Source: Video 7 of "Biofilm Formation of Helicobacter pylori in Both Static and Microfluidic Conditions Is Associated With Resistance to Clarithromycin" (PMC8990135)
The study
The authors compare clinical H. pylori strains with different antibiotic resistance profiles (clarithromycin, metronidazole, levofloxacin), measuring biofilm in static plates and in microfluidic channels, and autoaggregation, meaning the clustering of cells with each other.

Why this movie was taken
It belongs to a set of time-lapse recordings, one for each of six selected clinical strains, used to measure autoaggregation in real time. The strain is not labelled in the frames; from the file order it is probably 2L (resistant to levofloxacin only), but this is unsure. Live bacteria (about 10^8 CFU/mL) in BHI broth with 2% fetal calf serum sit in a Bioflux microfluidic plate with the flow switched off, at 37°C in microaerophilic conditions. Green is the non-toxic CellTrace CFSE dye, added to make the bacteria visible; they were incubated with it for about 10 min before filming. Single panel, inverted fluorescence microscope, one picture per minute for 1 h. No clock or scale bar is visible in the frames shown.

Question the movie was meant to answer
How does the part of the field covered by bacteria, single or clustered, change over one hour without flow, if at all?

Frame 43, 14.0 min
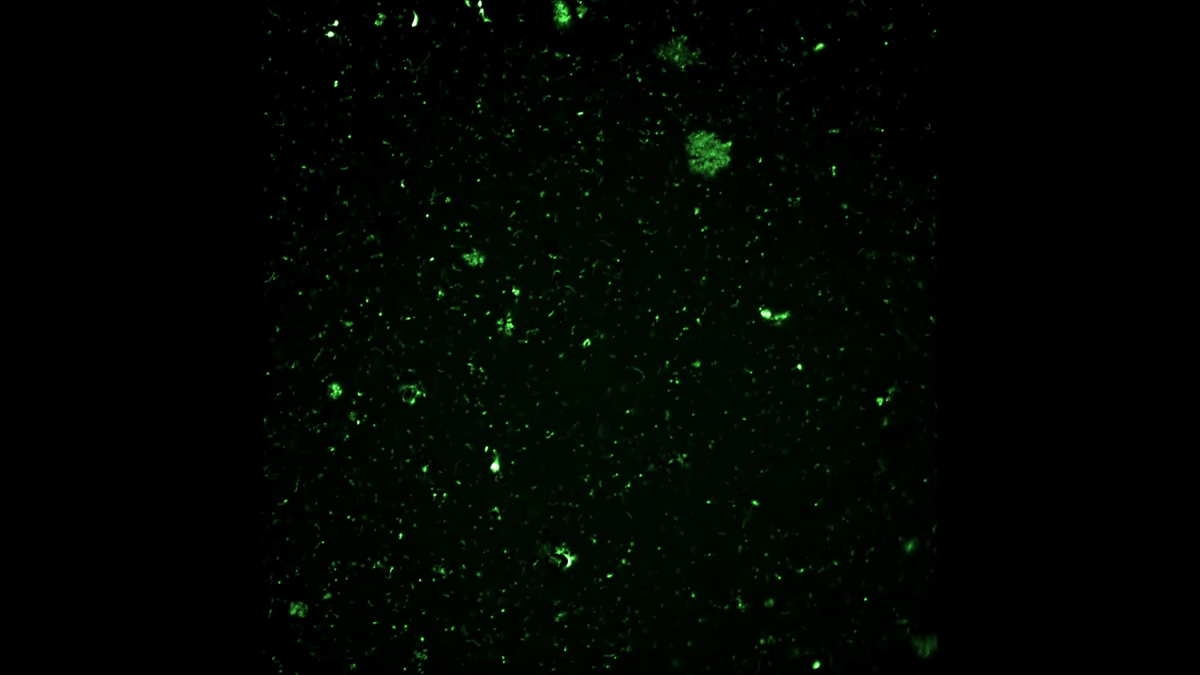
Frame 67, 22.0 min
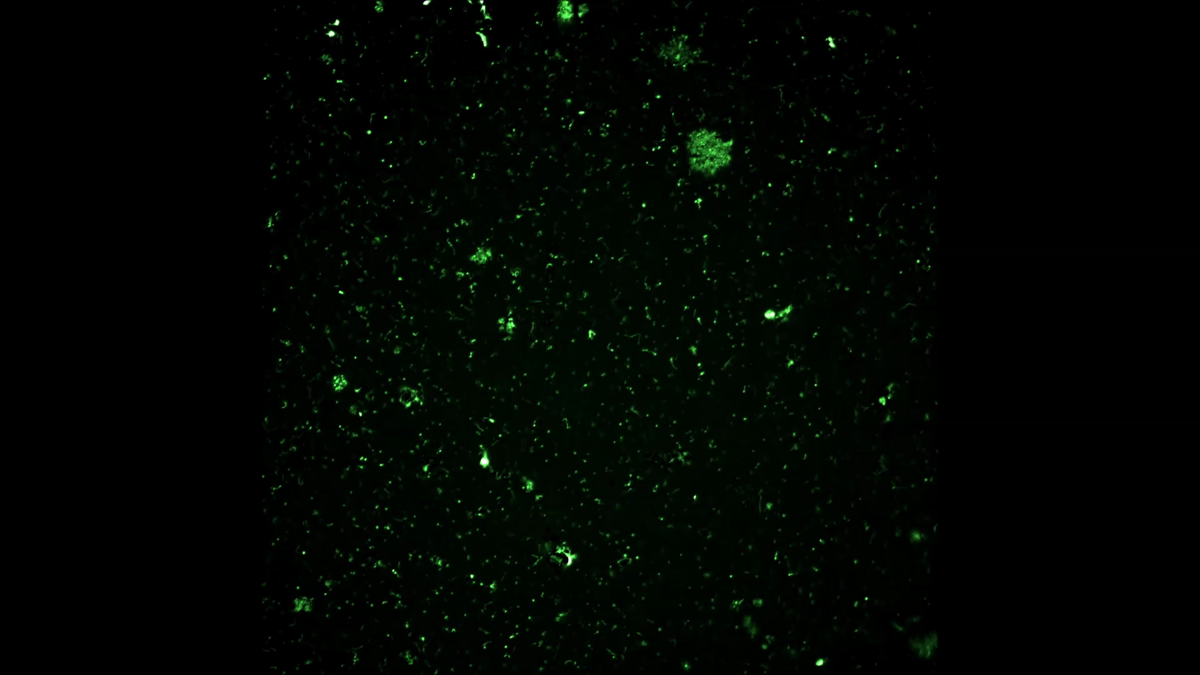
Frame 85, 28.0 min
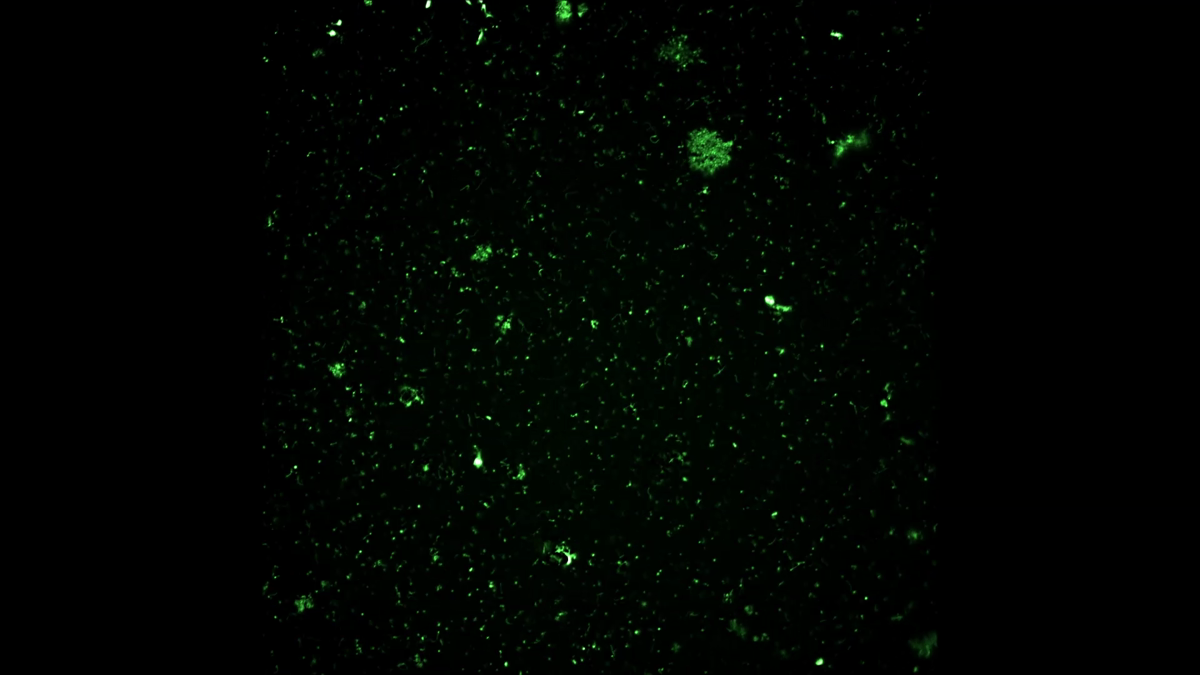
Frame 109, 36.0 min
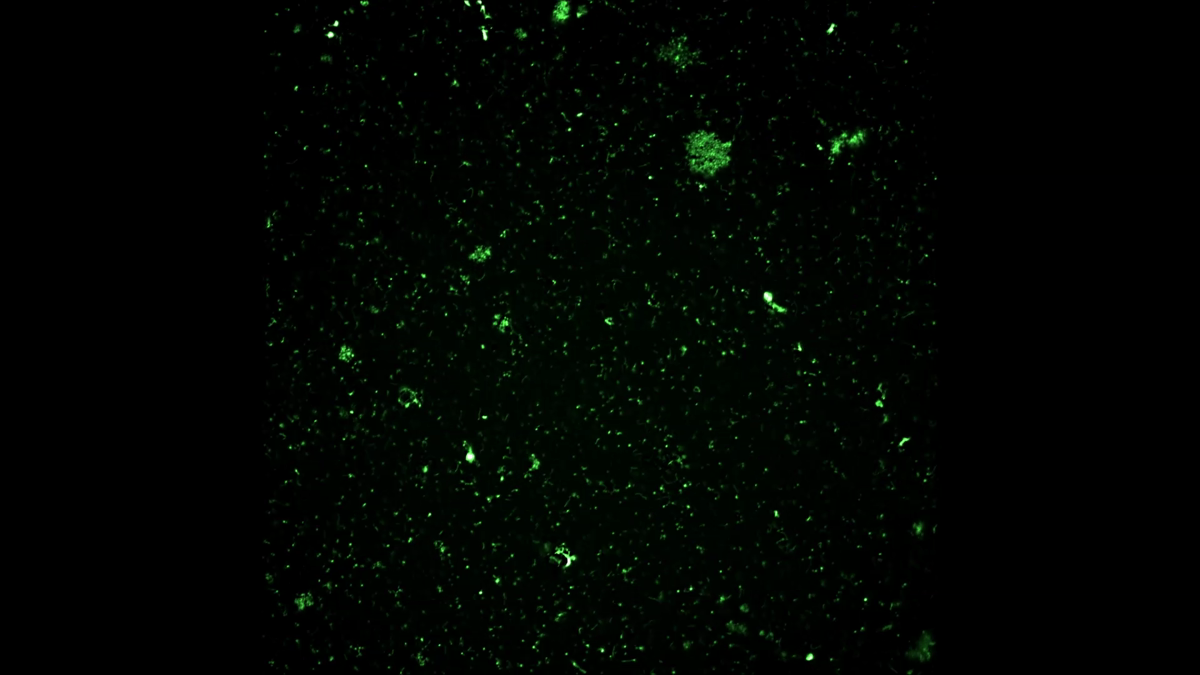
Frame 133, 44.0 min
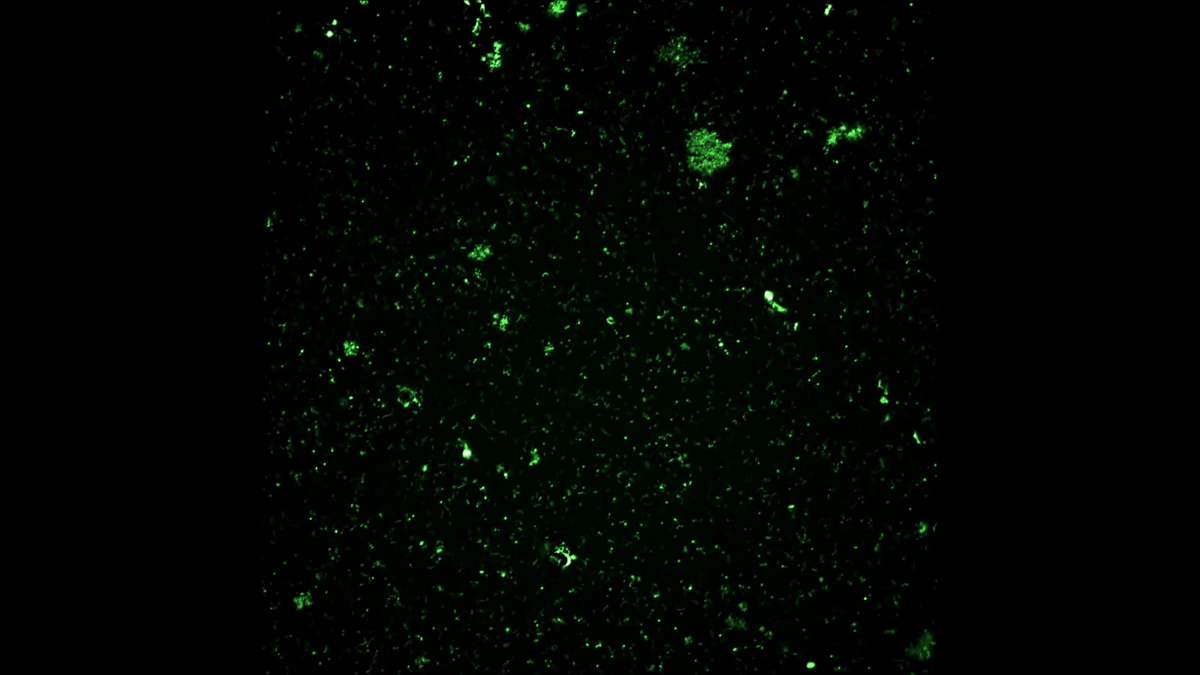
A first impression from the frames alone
Aggregates that land late hardly creep at all: mobility seems to follow time in the movie more than time since landing. The two clumps that land at about 13 and 17 min both creep a similar distance toward the upper edge over the next 25-30 min, roughly one large-cluster diameter, then stop by about 44-48 min. The branched aggregate (28 min) shifts much less. The clumps that land at 47-48 min in mid field and below the branched aggregate stay almost where they land. If each group had to mature its own attachment, late arrivals should also creep at first. This pattern weakens the earlier reading of group-by-group firming. It favours a shared factor that fades or builds with time: decaying residual flow, or a plate surface that becomes stickier as protein, vesicles or cells coat it. Only a few clumps support this, they differ in size, and the late ones are watched for only about 12 min. The clump landing at 43 min near the upper chain does still move, so the rule is not absolute.

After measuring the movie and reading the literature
Some settled bacterial clumps follow a shared drift
In two of five recordings made without pumped flow, clumps of Helicobacter pylori on average creep in the same slowly changing direction as the loose single cells around them, which may partly explain why some late-landing clumps look still, but individual clumps also move in ways this drift does not explain.

The reader saw that clumps landing early creep far and clumps landing late do not, and proposed a factor tied to clock time. Tracking confirms the named examples: clumps of 13 and 17 min move up by 43-45 px, the branched one of 28 min by about 12 px, two clumps of 48 min by 1-2 px. Three objects of different age slow together at about 44-50 min. As a rule about late arrivals the claim is not established: over all ten newly landed larger clumps, landing time does not significantly predict movement in the first 8 min (rho -0.18, p 0.62), and small new objects move as far late as early. It is significant in 1 of 4 sibling movies.

The two shared factors proposed were tested on the single objects. A stickier surface should leave more of them fixed; the share staying put for 5 min is flat at 0.14-0.15 from 6 to 60 min in Video 7. It rises slightly in Video 8, and in Video 9 new objects move less with clock time, so stickiness is disfavoured only here. A background flow should move loose objects together: they drift up at 0.5-0.8 px/min between 12 and 42 min and 0.1-0.2 from 42 to 54 min, while fixed ones do not shift. Video 5 is clearer. Its drift reverses, clumps follow (vector correlation 0.91, against 0.64 in Video 7), 8 of 9 early clumps go right and 10 of 13 late ones go left. Video 8 is weaker, Video 6 shows no match, Video 9 is unusable: two of five movies.

Several results stand against drift as the whole answer. The two early clumps move about twice the summed cell drift. The bright body goes left while cells go slightly right. New objects after 44 min still move up. The drift is near zero at first, so it rises and falls. Clumps do not step together minute by minute. Crowding and pushing by cells were not tested, and drift was not subtracted clump by clump.

Firming with age is not ruled out: displacement falls with time since landing in Videos 7, 8 and 9, although track survival may add to this. The argument against firming is therefore too strong, since both can act.

The source of the drift is inferred. The source paper plots coverage only (Figure 5). The consequence is mostly technical: at least two of these 'no flow' recordings are not fully still, so clump movement in them should not be credited to the bacteria without a drift check. Fixed and floating beads filmed together would settle it.

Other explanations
(1) A surface that becomes stickier with clock time (10% as main cause in Video 7). Against: the excess fraction of small objects within 1.5 px after 1 min is 0.20-0.22 throughout and after 5 min 0.14-0.15 from 6 to 60 min, while objects rise from 715 to 1,881. This tests small objects, not clumps. For, in other movies: in Video 8 the 5-min value rises from 0.28 to 0.34, and in Video 9 movement of new objects falls with clock time after allowing for age and size (-0.12 per 10 min, CI -0.18 to -0.07, n=222). So stickiness remains open for those strains.
(2) Each clump firms its attachment with age (30% as a contributor; can coexist with drift). For: ln displacement falls with ln age in Video 7 (-0.18, CI -0.28 to -0.06), Video 8 (-0.15, CI -0.25 to -0.04) and Video 9 (-0.12, CI -0.18 to -0.07); clock term unresolved in Video 7 (-0.08 per 10 min, CI -0.24 to 0.06). Against: interval crosses zero in Video 5, no effect in Video 6 (-0.00); A and the bright body keep moving for 30-48 min and then stop. Track survival may create part of it.
(3) Size or chance catching of single clumps (20% for the two still clumps of 48 min). They cover about 440-500 px against 190-260 for A and B. Size does not predict displacement in Video 7 (rho -0.19, p 0.60); it does in Video 8 (-0.44) and Video 9 (-0.33, p 0.03).
(4) Stage or focus drift: stage drift excluded by fixed cells and clumps; focus not measured separately.
(5) Crowding by settled cells, or swimming cells pushing clumps: not tested. These could explain the motion beyond the drift.

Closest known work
PMC5491521 (opened by passages), the nearest on mechanism: bacteria become irreversibly attached within minutes through multiple tethers; it bears on rival 2. It follows nanometre motion of single cells, not micrometre creep of clumps.
PMC8990135 (source, opened): same movies; coverage only, no tracking.
PMC11513322 (same group, opened by passages): later 1-h autoaggregation time-lapse in 12-well plates, again coverage; no clump drift in the passages read.
PMC12122956 (abstract opening only): gravity-driven flow falls as the hydraulic head falls, one possible source.
PMC4807362 (opened by search words; the one passage returned does not cover this): aggregates seeding biofilms.
Left as new: only the measurement that clumps and cells share a slow drift in 2 of these 5 unflowed movies. Six searches, so absence in print is weakly tested.

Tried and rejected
Stage jitter as the cause (fixed cells show no shift). Common minute-by-minute jerks between clumps (no correlation). Rising immobile fraction as a sign of a stickier surface (flat in Video 7, rises slightly in Video 8). Clump gain against age and clock: intervals too wide. A first cohort analysis was replaced because broken tracks could pose as new arrivals; the strict version requires no earlier object within 12 px. Circular-shift p values set aside because neighbouring shifts are dependent (they give 0.0 even for Video 6, where the correlation is 0.10). Video 9 drift estimate unstable because few cells move.

